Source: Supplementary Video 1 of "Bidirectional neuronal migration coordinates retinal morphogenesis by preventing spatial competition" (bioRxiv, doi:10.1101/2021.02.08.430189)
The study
The authors film newborn photoreceptors (PRs) in the retina of living, anaesthetised zebrafish embryos, and ask how these cells behave while the tissue is still growing and progenitors still divide at its apical surface.

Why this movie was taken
It is part of the basic description of single PRs in unperturbed embryos. Two parts are shown one after the other, each introduced by text. Part 1: Tg(ath5:gap-RFP), gray, membrane label of early neurogenic progenitors; Tg(crx:gap-CFP), membrane label of differentiating PRs, shown in a dark purple to yellow lookup table (min to max signal). Part 2: trβ2:tdTomato, gray, labels L-cone PRs; the last frame, gray only, is probably from this part. A yellow dot marks the PR being followed. Light-sheet microscopy, z step 1 µm, stated interval 5 min; crx signal was denoised with CARE. Clock in hours:minutes; it reads 05:00 in the last frame. Scale bar 10 µm in the last frame. The frames seen do not label which end is apical.

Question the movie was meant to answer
Where is the cell body of a PR over time after its birth, does its position change, and if so how?

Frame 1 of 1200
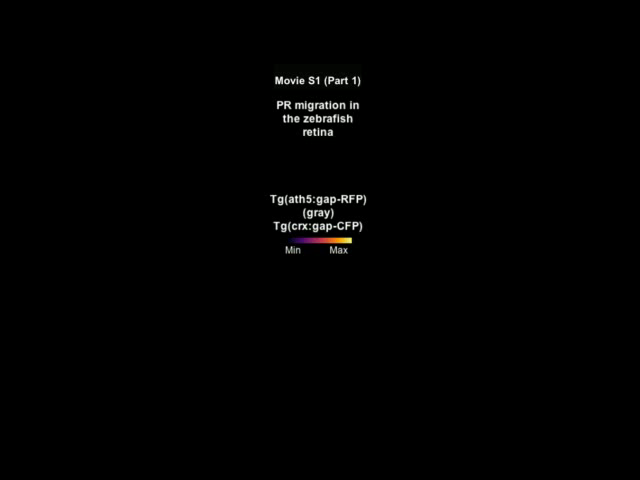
The embryonic zebrafish retina is a pseudostratified neuroepithelium: elongated progenitors span it from the apical surface, beside the pigment epithelium, to the basal surface, and their nuclei move apically to divide. From other work, photoreceptors (PRs) arise from such divisions and eventually form the apical-most neuronal layer, so a newborn PR begins close to its final address. It could simply stay there, but progenitors still need that surface for mitosis, so a PR cell body might also move away and return. Active movement would probably draw on microtubules or actomyosin, with an apical attachment keeping the cell anchored; displacement by crowded neighbours is the passive alternative.

The movie will test this by following single cell bodies in unperturbed embryos. Membrane-targeted ath5:gap-RFP outlines cells of the early neurogenic lineage, and crx:gap-CFP marks those taking on PR identity. Rising CFP would indicate crx promoter activity and accumulated reporter, with a lag for protein synthesis and maturation, so it cannot time fate commitment exactly.

No tissue is visible yet: this frame is a title card naming the reporters and "PR migration". The word announces movement, but the starting position, direction, speed and mechanism remain to be shown by the cells.

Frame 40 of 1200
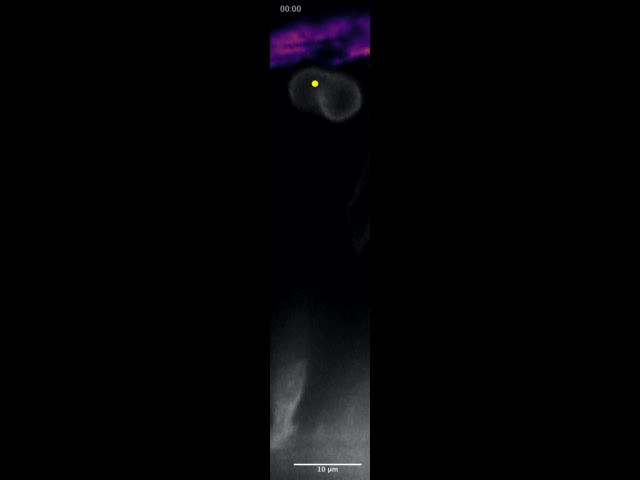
The followed cell begins as one of two rounded, touching cells, very probably sisters that have just divided. Ath5:gap-RFP outlines each at roughly 6 µm across, with a shared interface, but the division itself is not shown, so late cytokinesis is an inference. Rounding at the tissue edge fits an apical mitosis, and the sisters lie side by side along that surface, so both would start at a similar depth.

Neither cell has detectable crx:gap-CFP yet, as expected if PR identity is only now being established and the reporter lags behind. The CFP-channel band beyond them runs along the surface in flat streaks, unlike columnar PRs; it may be pigment epithelium or other overlying tissue, possibly autofluorescent.

Strong ath5 signal some 40 µm away probably comes from the early-born ganglion cell region, which would make that side basal. This is 00:00, so the starting position is set but no movement has been shown.

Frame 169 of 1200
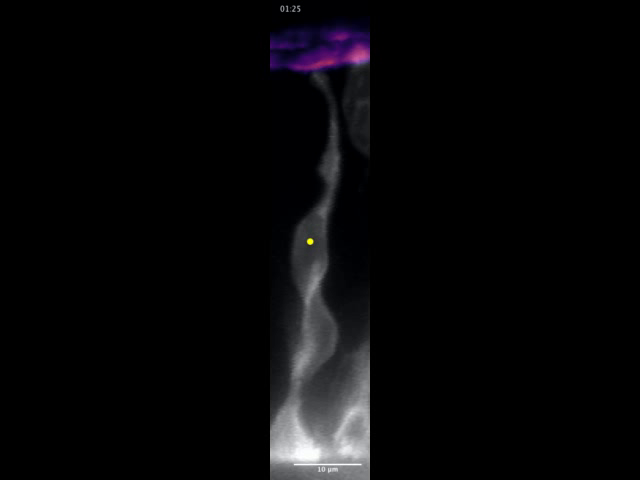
The newborn PR leaves its birthplace and moves its cell body basally while remaining tethered to the apical surface. By 00:10 the two presumed sisters have changed from spheres to spindles, with a thin basal process ahead of them and a shared-looking apical contact. By 00:25 they are stacked, the sister deeper. The followed soma covers roughly 24 µm by 01:10, about 9 µm of it between 00:25 and 00:40 (~0.6 µm/min), then holds its depth to 01:25 as the sister reaches nearly 40 µm.

As the soma descends, the apical process lengthens, keeping the polarity and attachment needed for a possible return. Such fast, persistent travel favours active translocation over random jostling, though crowding could contribute. In retinal ganglion cells, stabilised microtubules in the apical process help drive basal translocation; a similar push is plausible here, but no cytoskeleton is labelled.

Ath5 membrane signal strengthens, but crx:gap-CFP is still undetectable in either cell, so departure precedes visible crx reporter.

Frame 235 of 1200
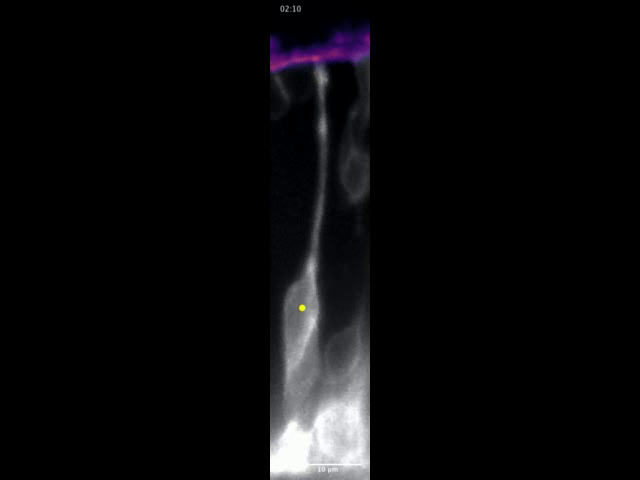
The PR resumes its basal descent, so the hold in depth at 01:25 was a pause and not the end of the journey. Its soma sinks about 6 µm by 01:40, slows to roughly 2 µm over the next 20 min, then drops about 3 µm more by 02:10, reaching some 36 µm below the apical surface. The sister advances more slowly, so the followed cell catches up until the two press together along an oblique boundary. Crowding by the sister may explain the slowdown, but could not pull the soma basally.

The apical process thins and straightens into a tether nearly 30 µm long as its mid-length swelling disappears. Its tip fades between 01:30 and 01:45 but is back by 01:55, probably having left the imaging plane; attachment therefore seems to persist. A neighbouring soma also sinks, but stays far shallower, which argues against simple bulk flow.

Ath5 signal brightens further in both cells while crx:gap-CFP remains undetectable, so basal travel continues before visible crx reporter.

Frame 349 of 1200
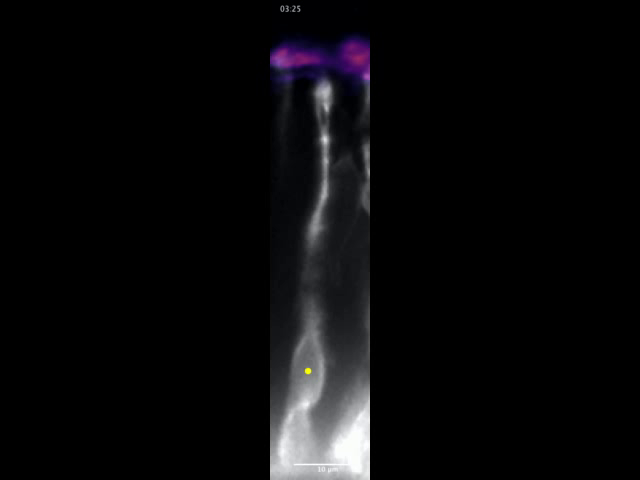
The PR completes its basal descent and comes to rest. Its soma sinks from about 36 to 45 µm below the apical end of its process by 02:45, slowing as it goes, then holds that depth to 03:10. At 03:25 it is perhaps 2 µm shallower, too little to call a return.

The stop comes beside the strongly ath5-positive, presumed ganglion cell region, with the sister beneath. Crowding there could halt the soma, or the basal drive may simply fade; the movie cannot separate these. A neighbouring soma stays far shallower, again arguing against bulk flow.

Two apical strands separate along part of their length between 02:35 and 03:10 and rejoin above, so the single tether described earlier was probably both sisters' processes bundled together. They still reach the apical surface; the faded stretch at 03:25 has probably left focus. Each sister thus likely keeps its own route back.

crx:gap-CFP remains undetectable in both, so the descent ends before visible reporter.

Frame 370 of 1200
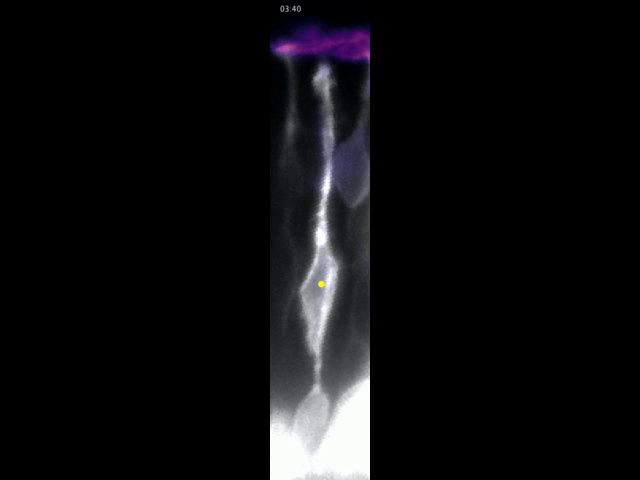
The PR now reverses direction and carries its soma back toward the apical surface, so the stop near the presumed ganglion cell region was a turnaround after roughly 40 min. Relative to its apical tip, it rises from about 43 to 37 µm in one step by 03:30 (~1.2 µm/min), nearly holds to 03:35, then reaches about 31 µm by 03:40. That averages around 0.8 µm/min, faster than the descent as a whole (~0.3 µm/min) and comparable only to its quickest stretches.

The sister stays near 52 µm, so the pair separates with a thin process stretched between them. This may be the PR's trailing rear or, as each sister probably has its own apical process, the sister's process running up past the PR. One sister rising while the other stays favours a cell-intrinsic drive over bulk flow. The PR's apical process shortens as the soma advances, still reaching the surface. Actomyosin contraction behind the nucleus or pulling along the process could power this; neither is labelled.

Crx:gap-CFP is still undetectable at 03:25, but a faint tint caps the apical end of the soma at 03:30 and covers the soma and process by 03:40, when a shallower neighbour also carries it. The reporter thus becomes visible while the soma is still deep, at the start of return, though this is near the display limit and lags the promoter. The slight rise at 03:25 may have been the start of return.

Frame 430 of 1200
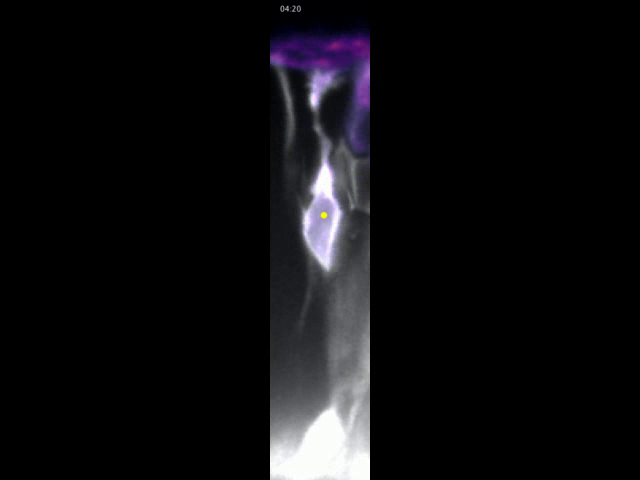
The PR keeps returning apically while turning on its identity reporter. Its soma rises from about 32 to 21 µm below the apical end by 04:10, roughly 0.4 µm/min and slower than the start of the return, then gains little by 04:20. The apical process stays attached and shortens as the soma climbs, while the rear draws in last: it is blunt until 04:05, then tapers and lifts. Rear actomyosin contraction could do this, but remains untested.

Crx:gap-CFP now clearly marks the soma and apical process, supporting the faint signal noted before. Reversal thus precedes strong reporter, though its lag leaves open whether crx-dependent differentiation helps trigger it.

The sister stays in the presumed ganglion cell region without evident CFP, although bright ath5 could mask it. Other zebrafish work proposes that apical divisions produce one ganglion or amacrine cell and one committed precursor, such as a cone precursor (PMC5767219), so the deep sister is probably a ganglion cell. The thread between the cells continues beneath the PR's blunt rear, in line with the sister, while a separate fine tail leaves the PR's rear at 03:55; the thread is therefore probably the sister's thinning apical process.

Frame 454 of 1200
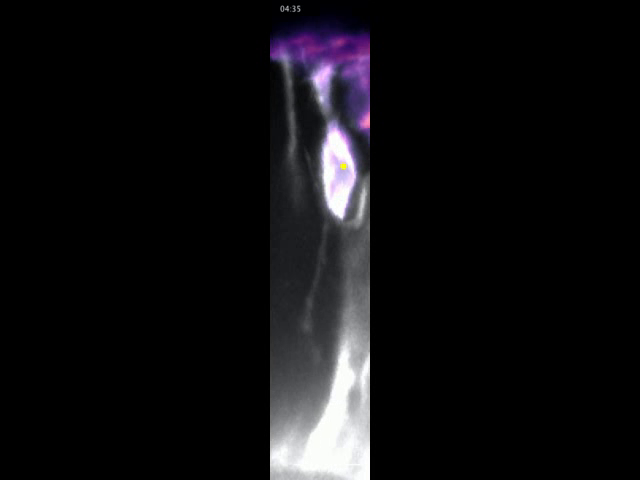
The PR resumes its apical return after the near-stall, and it does so in bursts. Its soma rises only about 2 to 3 µm relative to the apical end between 04:20 and 04:30, then about 4 µm in the next 5 min (~0.8 µm/min), ending roughly 15 µm below that end. The apical process shortens to match.

At 04:30 the soma is pinched near its apical shoulder, its dim interior bent through the narrowing, just before it jumps forward and its rear lifts. Probably the nucleus squeezes past crowded neighbours, under apical pull or rear actomyosin contraction; neither nucleus nor motors are labelled.

Crx:gap-CFP appears to intensify in the soma, so PR differentiation continues during travel. Neighbouring crx-positive cells already lie near the surface, the likely destination.

The thin basal thread meets the PR's rear at 04:30 but lies beside it at 04:35, so its owner remains unresolved. The presumed sister stays deep; its taller apical taper may be reshaping or another cell entering the plane.

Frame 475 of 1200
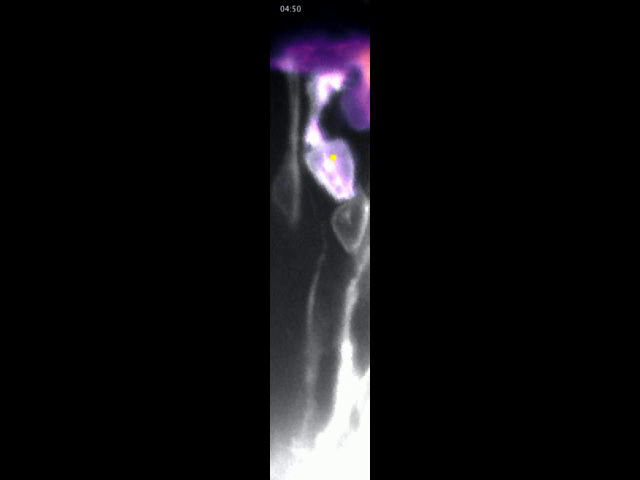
The PR nearly stalls again and rounds up instead of advancing. Its soma centre stays roughly 15 µm below the apical end, while its rear lifts about 3 µm by 04:50 and its front blunts, shortening it from about 14 to 9 µm. Drawing in the rear fits actomyosin contraction, but release from lateral squeezing could also round the cell; neither can be tested here.

The apical process stays attached but becomes thick and kinked, with a broad, crx-rich foot. Until 04:45 bright membrane caps the dim, probably nuclear interior; by 04:50 much of it sits in the process base, probably endomembranes such as Golgi lying ahead of the nucleus. Crx-positive neighbours may crowd the remaining path.

The basal thread now ends short of the PR, so it is probably not the PR's own process. An ath5-positive soma without evident CFP touches the PR's rear, and a strand appears to link it to the deep layer, so the "taller taper" I tentatively assigned to the sister may belong to this cell.

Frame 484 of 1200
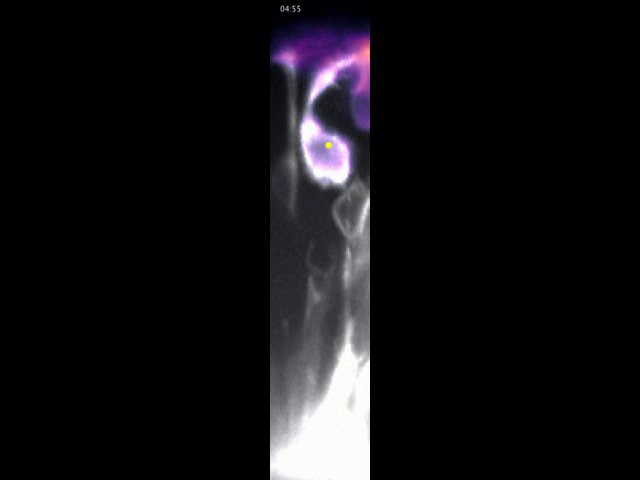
The PR nearly holds its depth and rounds further while its apical process straightens out. Its rear and centre rise about 2 µm, but the apical surface shifts roughly 1 µm the same way and the ath5-positive soma beneath rises with it, so the PR's own advance is 1 µm at most. The return is therefore still stalled short of the surface.

The kinked, thick process becomes a smooth, thinner arc that curves past the crx-positive neighbours to the surface. The broad foot I described at 04:50 was probably a folded stretch of this process. Renewed tension could straighten it, although a change of optical plane may contribute.

The crx- and ath5-bright membrane still fills the process base, ahead of a single dim, oval interior, supporting endomembranes lying apical to the nucleus. The basal thread gives way to faint, cup-shaped membrane outlines not joined to the PR, which further suggests that it belonged to another cell.

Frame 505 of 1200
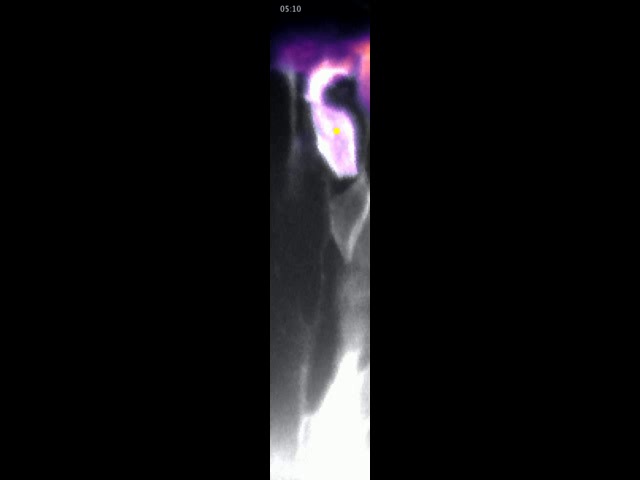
The PR breaks its stall and carries its soma nearer the apical surface, reshaping as it goes. From 04:55 to 05:00 the round soma stretches to roughly 14 µm: its front pushes into the process base while its rear tapers. It holds this through 05:05, then by 05:10 the rear blunts and lifts about 3 µm. Because the surface itself shifts slightly, the net gain is about 3 µm, leaving the centre some 12 µm below it.

The front-first, rear-last order fits a cell squeezing through a confined path, with rear contraction probably completing the step. The dim interior, a single oval at 04:55, looks two-lobed at 05:00 to 05:05, perhaps a deformed nucleus or membranes overlying it.

The narrow neck disappears as the apical process shortens and thickens, still hooked around its neighbours and rich in crx:gap-CFP. A gap opens behind the PR, above the ath5-positive cell, so that cell is unlikely to be pushing it at this step.

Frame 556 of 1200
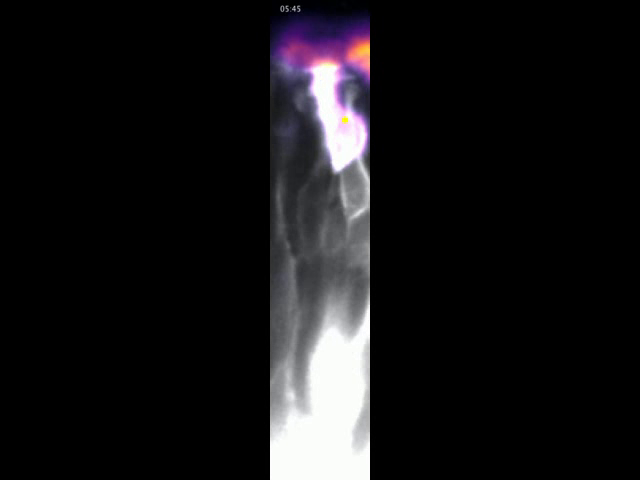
The PR stays just short of the surface and reshapes there, with no lasting apical gain. Its hooked apical process opens into a broad column by 05:20, and its rear lifts roughly 3 to 4 µm relative to the surface by 05:30, making the cell short and compact. By 05:35 the rear drops back by a similar amount and the soma is pinched off below a narrower process. Soma depth ends near 11 µm, hardly changed from the start, so rear contraction alone evidently does not secure an advance. The cell probably probes a crowded path, held by its apical attachment but pushed back by neighbours.

Two dim pockets at 05:30 could be a constricted nucleus or a second crx-positive cell overlapping the PR. Overlap might also explain the saturated column at 05:45, so that brightness is weak evidence for more crx reporter.

The ath5-positive cell beneath stretches into a spindle alongside, while faint, spindle-shaped to rounded ath5 outlines appear deeper, probably cells entering the plane or starting ath5 expression.

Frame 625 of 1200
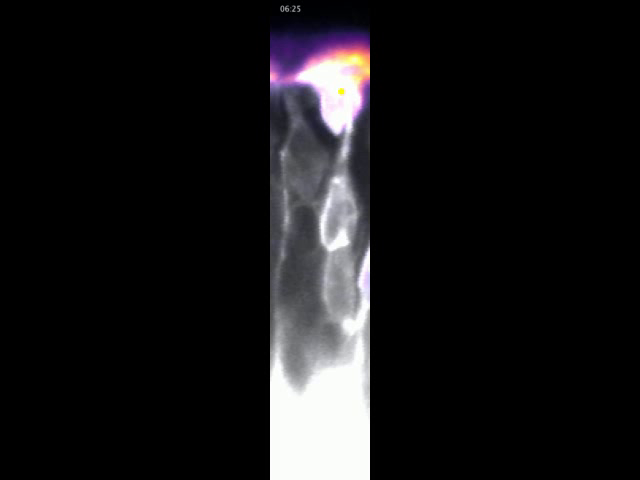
The PR completes its return: its soma breaks out of the near-surface stall and settles against the apical surface. Until 06:00 it holds depth behind a narrow process. By 06:05 its front fills that process, and by 06:15 the rear has lifted, leaving the soma centre roughly 5 µm below the surface, a net rise of about 6 µm. It then broadens and stays there to 06:25. Probably the nucleus finally squeezes past its neighbours, aided by rear contraction. Crx:gap-CFP is saturated, so it cannot report further differentiation.

An ath5-bright cell moves the opposite way. Its soma sinks about 5 to 6 µm between 06:05 and 06:20, trailing a lengthening apical process beside the PR. It may be the cell seen beneath the PR earlier. By 06:20 it is stacked on another ath5-positive soma across a bright contact, much as the PR and its presumed sister were on their way down. This two-way traffic argues against bulk flow, though trading places could clear space. A separate, deep ath5-bright cell with a faint CFP tint may be another PR in transit.

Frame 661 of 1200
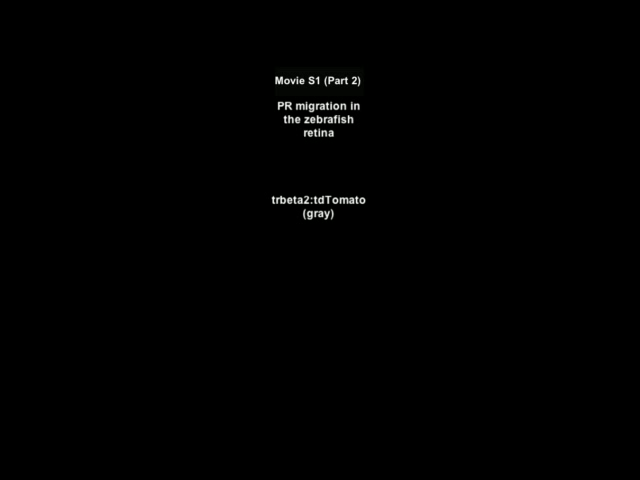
The movie now turns from one ath5-lineage PR to the L-cone subtype, but this frame is only a title card, so no new cell behaviour is visible. Part 1 followed that PR on a round trip: its soma sank about 45 µm by 02:45, turned back around 03:25 and settled near the apical surface by 06:15. That is one example, and Part 2 can ask whether cells with a defined cone identity make a similar trip.

Trβ2 encodes a thyroid hormone receptor needed for L-cone fate. tdTomato is not listed as membrane-tagged, so it will probably fill the cytoplasm, showing whole-cell shape more than borders. In other zebrafish work, trβ2-positive precursors can divide symmetrically into two L cones. If that happens here, both sisters might return apically, unlike Part 1's presumed ganglion-cell sister. Reporter lag could hide the earliest movement.

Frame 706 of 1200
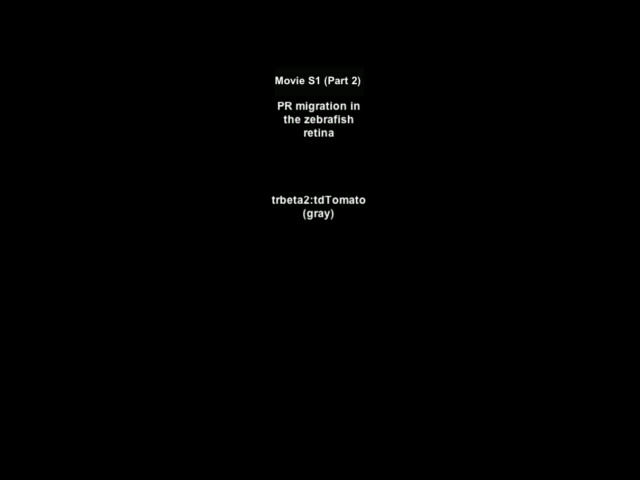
No cell is in view yet: the Part 2 title card is still up, so the L-cone photoreceptors have shown nothing new and the round trip in Part 1 remains a single example. The card again lists only trβ2:tdTomato, with no second reporter for progenitors or other neurons. Part 2 can therefore follow the depth of trβ2-expressing cells, but it will probably say little about the unlabelled neighbours that might crowd or displace them.

If L-cone somata also sink and then return while staying attached apically, the two-way trip would extend to a defined cone subtype. If they stay near the surface, the trip may vary between photoreceptors, or the reporter may have become visible only after the cells came back.

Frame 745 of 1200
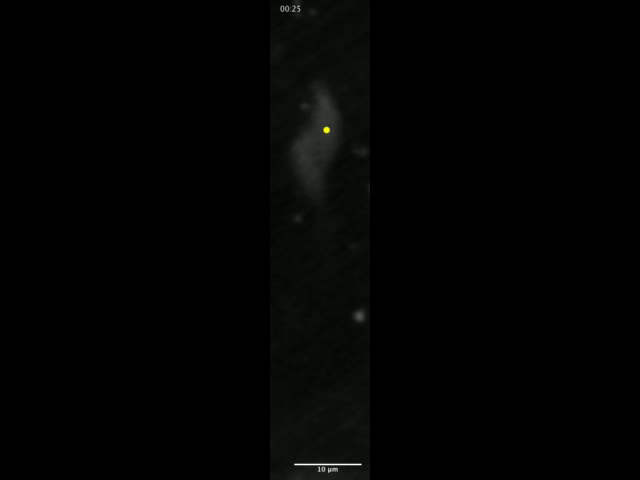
The L-cone precursor begins to leave the presumed apical surface, and its trβ2 reporter is already on. Dim tdTomato at 00:00 fills a broad, faintly two-lobed body about 9 µm wide lying along that surface, probably two newborn sisters side by side, although the division is not shown and the cytoplasmic label hides their border.

By 00:15 the pair has become a tilted stack, with the unmarked lobe about 8 µm deeper and then holding there. The followed cell sinks only about 4 µm by 00:25, unevenly. Its upper end stays in place and narrows into a probable apical process, while a basal taper forms below the deeper lobe. As in Part 1, staggered descent from a fixed apical end fits active translocation, though crowding by unlabelled neighbours remains possible.

TdTomato brightens, and its presence in both lobes fits a symmetric trβ2 division with inherited reporter. My worry that reporter lag would hide the earliest movement thus does not seem to apply here.

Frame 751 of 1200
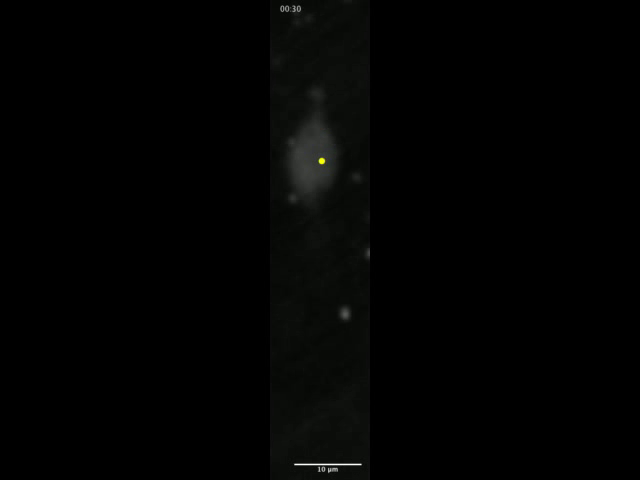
The L-cone precursor now makes its first clear basal step. Its soma sinks about 4 to 5 µm between 00:25 and 00:30, roughly 0.9 µm/min, as much in 5 min as in the 25 min before. The presumed sister's lower end barely moves, so the followed cell catches up and the tilted stack becomes one broad, ovoid mass about 7 µm wide. A faint notch in its base suggests two somata side by side, although cytoplasmic tdTomato hides their border and the dot is the main guide to the followed cell's depth.

The upper end stays in place while the cell body drops away, leaving a thin neck with a small swollen tip. This is probably an apical process, perhaps both sisters' bundled together, with an endfoot still attached at the surface. Unequal movement of the two somata argues against whole-tissue drift and fits an active basal push, possibly microtubule-based as guessed for Part 1. Squeezing by unlabelled neighbours cannot be excluded.

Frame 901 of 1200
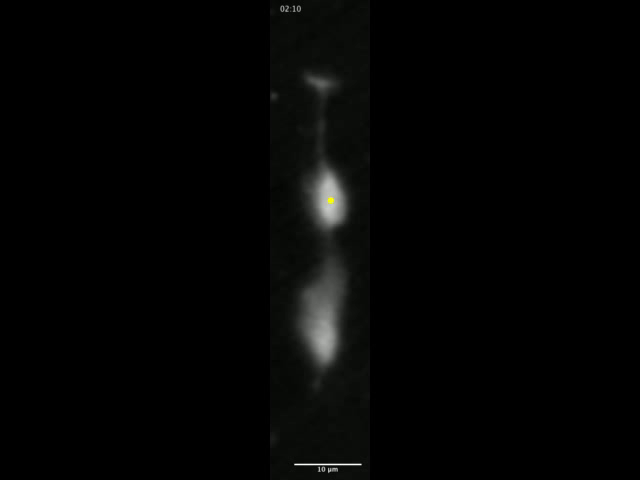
The L-cone precursor finishes its basal trip and turns back, so the two-way movement extends to this cone subtype. Its soma sinks from about 10 to 25 µm below the apical endfoot by 01:35 (~0.2 µm/min overall), pausing between 01:10 and 01:30, and stays near its deepest point to 01:55. It then rises about 9 µm by 02:10. Some 7 to 8 µm of this comes in a single step between 02:00 and 02:05 (~1.5 µm/min), and the apical process shortens to match. Return therefore starts as a burst, several times faster than the descent. The turnaround is shallower and earlier than in Part 1, so its depth is not fixed.

The presumed sister precedes it; a fainter lobe ahead of the pair from 00:50 to 01:30 may be a basal process or another, dimmer cell. The sister stays near 37 µm as the followed cell climbs, opening a gap between them. Sisters that share trβ2 expression thus reverse at different times, if both do, which favours cell-autonomous control over bulk flow.

The endfoot persists and spreads while its thin process, barely detectable at first, fills with tdTomato, so anchorage probably lasted throughout. Reporter brightens in both cells, most in the returning one, consistent with ongoing L-cone differentiation, though compaction or focus may add to its jump during the burst. Microtubule-driven descent and actomyosin-driven return remain guesses.

